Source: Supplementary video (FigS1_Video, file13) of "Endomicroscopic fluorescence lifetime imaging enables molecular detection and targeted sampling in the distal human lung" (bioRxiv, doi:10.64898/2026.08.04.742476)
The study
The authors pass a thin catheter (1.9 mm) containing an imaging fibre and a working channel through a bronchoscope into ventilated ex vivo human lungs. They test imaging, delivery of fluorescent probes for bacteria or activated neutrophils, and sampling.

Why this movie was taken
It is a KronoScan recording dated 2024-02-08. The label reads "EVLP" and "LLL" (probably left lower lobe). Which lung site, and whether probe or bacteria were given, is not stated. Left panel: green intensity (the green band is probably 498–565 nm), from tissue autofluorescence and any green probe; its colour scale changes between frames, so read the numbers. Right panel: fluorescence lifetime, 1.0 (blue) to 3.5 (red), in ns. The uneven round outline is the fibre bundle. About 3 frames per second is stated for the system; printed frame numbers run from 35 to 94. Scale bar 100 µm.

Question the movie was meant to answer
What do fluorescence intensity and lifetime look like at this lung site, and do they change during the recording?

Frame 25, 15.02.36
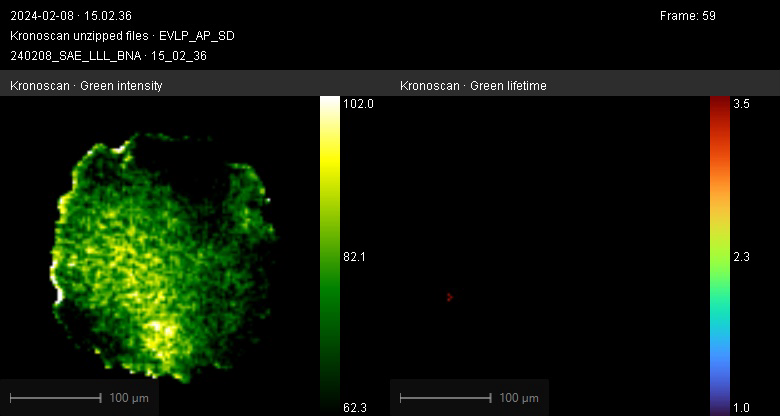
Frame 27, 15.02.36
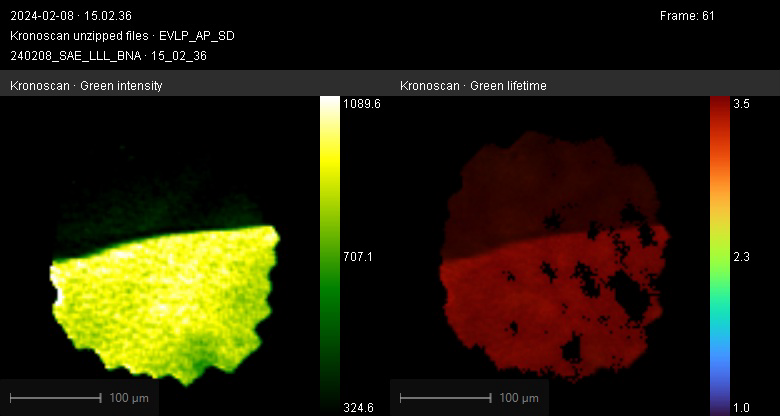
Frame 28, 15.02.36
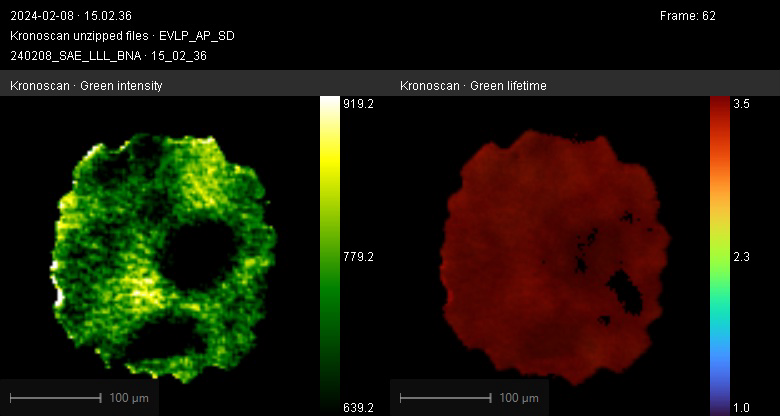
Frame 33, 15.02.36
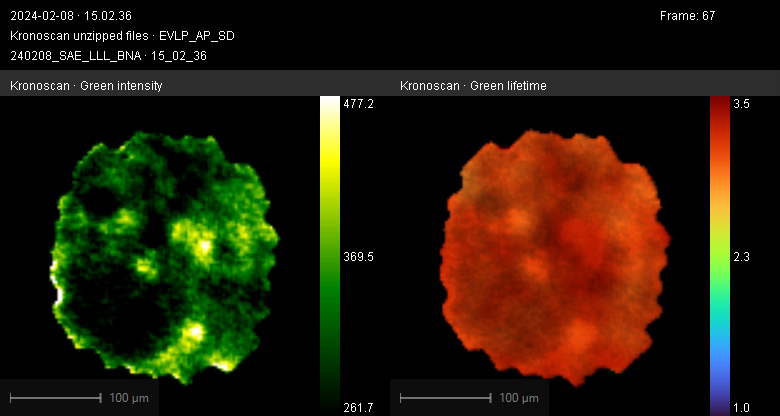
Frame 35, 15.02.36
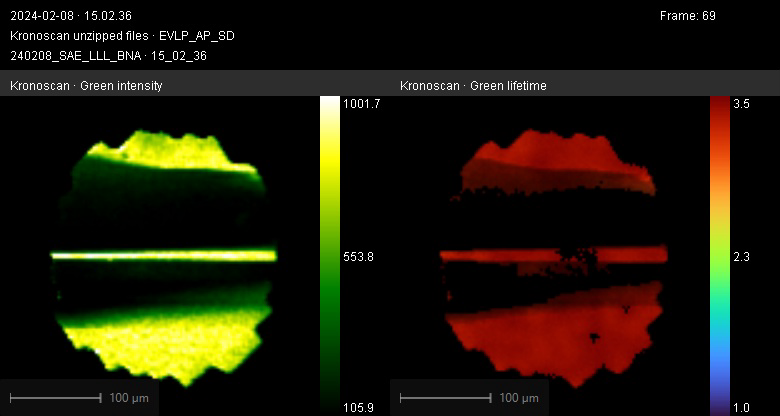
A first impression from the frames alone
At similar brightness, lifetime depends on whether tissue texture is visible. Seen: smooth, texture-free views keep a long lifetime even when dim, about 3.3-3.5 ns at 58 (top 314), 60 (185) and 74 (187). Textured views that are equally bright or brighter read about 3.0-3.2 ns at 67-68, 80-82 and 92-94 (tops 387-477). Intensity alone therefore cannot set the reading. The textured state recurs in the same part of the 14-frame cycle, so contact between tissue and tip probably changes with breathing and exposes a shorter-lived emitter. Plain elastin seems too weak, since the whole pre-flood signal was only about 40-128. Probe bound to wall or mucus, a changed probe environment or tighter contact could add to it. Readings at 60 and 74 may include light from neighbouring bright frames, but 58 had a dim successor and a bright predecessor, so it is not fully clean either.

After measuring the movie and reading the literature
Lifetime maps carry light from neighbouring frames
Dim, blurry views of probe liquid do read a longer fluorescence lifetime than equally bright views of lung wall, but the maps visibly carry signal from the following frame and every dim liquid view has a brighter neighbour, so this movie cannot show that seeing tissue is what shortens the lifetime.

What cannot be tested comes first: there are no raw decays, blank fibre or diluted probe, and leakage from a previous frame could not be isolated.

The movie is Fig. S2, delivery of 100 µl SmartProbe into distal lung. Before the flood the wall is dim, median about 48 counts. Liquid then fills the view in cycles, each followed by a patchy view of probe-coated tissue that dims.

The first reader saw that smooth liquid views stay long-lived when dim, while equally bright tissue views read shorter. That is in the pixels: at 205-390 counts, about 3.42-3.44 ns against 3.14-3.24, from 7 dim smooth frames of one movie.

It is not a clean comparison. In 2 of 2 testable flood onsets, the lifetime map already carries the next frame: P68 rises 0.17 ns where P69 will be bright and 0.02 where it will be hidden, with the same intensity change; P82 behaves alike, and two control steps fall slightly. All 7 dim smooth frames have a brighter neighbour. Allowing for the brightest of three frames cuts their excess from 0.22 to 0.07 ns. But that model was picked from eight; 5 of the 7 need leakage from the previous frame, which is inferred; and 3 of 7 (P58, P84, P85) still read about 0.12-0.20 ns too long. So the artefact probably makes the larger part of the gap, and a smaller true difference is open.

Texture is not a sufficient predictor. Freshly cleared textured views read 3.39-3.43 ns and fall as they dim in 3 of 3 washouts. Bright smooth P56 reads 3.14-3.25. One spot in the isolated glow of P86-87 reads 2.6 ns, although rim pixels there read 3.1-3.3.

The washout trend is what long-lived probe over shorter-lived tissue or fibre background would give. An earlier endomicroscope paper reported NBD-PMX at 4.02 ns against lung at 2-3 (PMC6363193), and the source paper describes altered lifetime in probe-exposed tissue. This movie's probe is unnamed. Two results speak against the simplest mixing: autofluorescence may be up to two-fold too weak, and brighter pixels within a textured frame are not consistently longer-lived.

Breathing contact is plausible: 12 breaths/min at about 3 frames/s is 15 frames, near the reported 14; cause was not tested. What is left is mainly technical: moving frames can contaminate their neighbours' lifetime, and the paper's motion filter compares each frame only with the preceding one.

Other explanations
A. Tissue contact itself exposes a short-lived emitter, and dim liquid truly stays long. For: raw gap 0.2-0.3 ns; residual in 3 of 7 frames; long-lived dim rim pixels. Against: textured P62 at 3.43; next-frame imprint; spot at 2.6 ns in isolated glow (one spot, may be tissue). 0.3 as a real contributor, 0.15 as the larger part.

B. Own photon count alone (fit bias, pile-up). For: trend within textured frames. Against: leaves 0.22 ns; P56 at about 1000 counts reads short. 0.08.

C. Constant short-lived fibre background. For: same 1/I form. Against: P57-58 unless frames mix. Needs a blank. 0.25 as contributor.

D. Wall- or mucus-bound probe with changed lifetime. For: autofluorescence up to two-fold too weak. No test possible. 0.15 as contributor.

E. Display selection by intensity cut (about 145) and 3.5 ns cap. Real; if holes are above the cap (inferred) it trims long smooth values, so it would not create the gap.

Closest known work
PMC6363193 (opened by passages) is nearest: fibre lifetime endomicroscopy, NBD-PMX on E. coli 4.02 ns against lung 2-3 ns; ten frames combined for display. Same: long-lived probe over shorter-lived lung. Differs: static tissue, pre-labelled bacteria, other detector and centre-of-mass fitting. Left as new: only the movie-specific washout curve and the next-frame imprint, the latter a technical matter.
PMC7485201 (opened by passages): Merocy-Van through a delivery fibre; no lifetime passage found.
Seen only as search results: PMC13155838, PMC10890895, PMC5144092, PMC6485003.

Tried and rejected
Eight models on the same 12-pixel blocks, all smooth+textured R2 / dim-smooth excess: own 0.33 / 0.22; own+next sum 0.22 / 0.29; previous+own sum 0.31 / 0.21; three-frame sum 0.44 / 0.16; mean 1/I of own and next 0.05 / 0.38; mean 1/I of three 0.04 / 0.36; max of own and next 0.38 / 0.16; max of three 0.58 / 0.07. The last was chosen after the fact, so is descriptive. With early flood frames included its R2 is 0.45.
Simple photon-sum leakage does not explain bright P56 reading short; an unweighted lifetime average would, but the matching mean-1/I models fit worst, so the rule is unknown.
Fixed fibre pattern: distant lifetime maps correlate 0.10-0.65 while intensity maps correlate -0.06 to 0.29, and holes recur above chance (0.37-0.52 versus 0.15-0.19, P70-72): a core-locked bias exists but does not explain frame-wide changes. Within textured frames pixel intensity and lifetime correlate only -0.50 to 0.38, so the 1/I trend holds between frames, not within them, which is against simple pixelwise mixing. Reading redness as lifetime was rejected because brightness varies separately. Colour steps near 3.5 ns are about 0.04 ns.

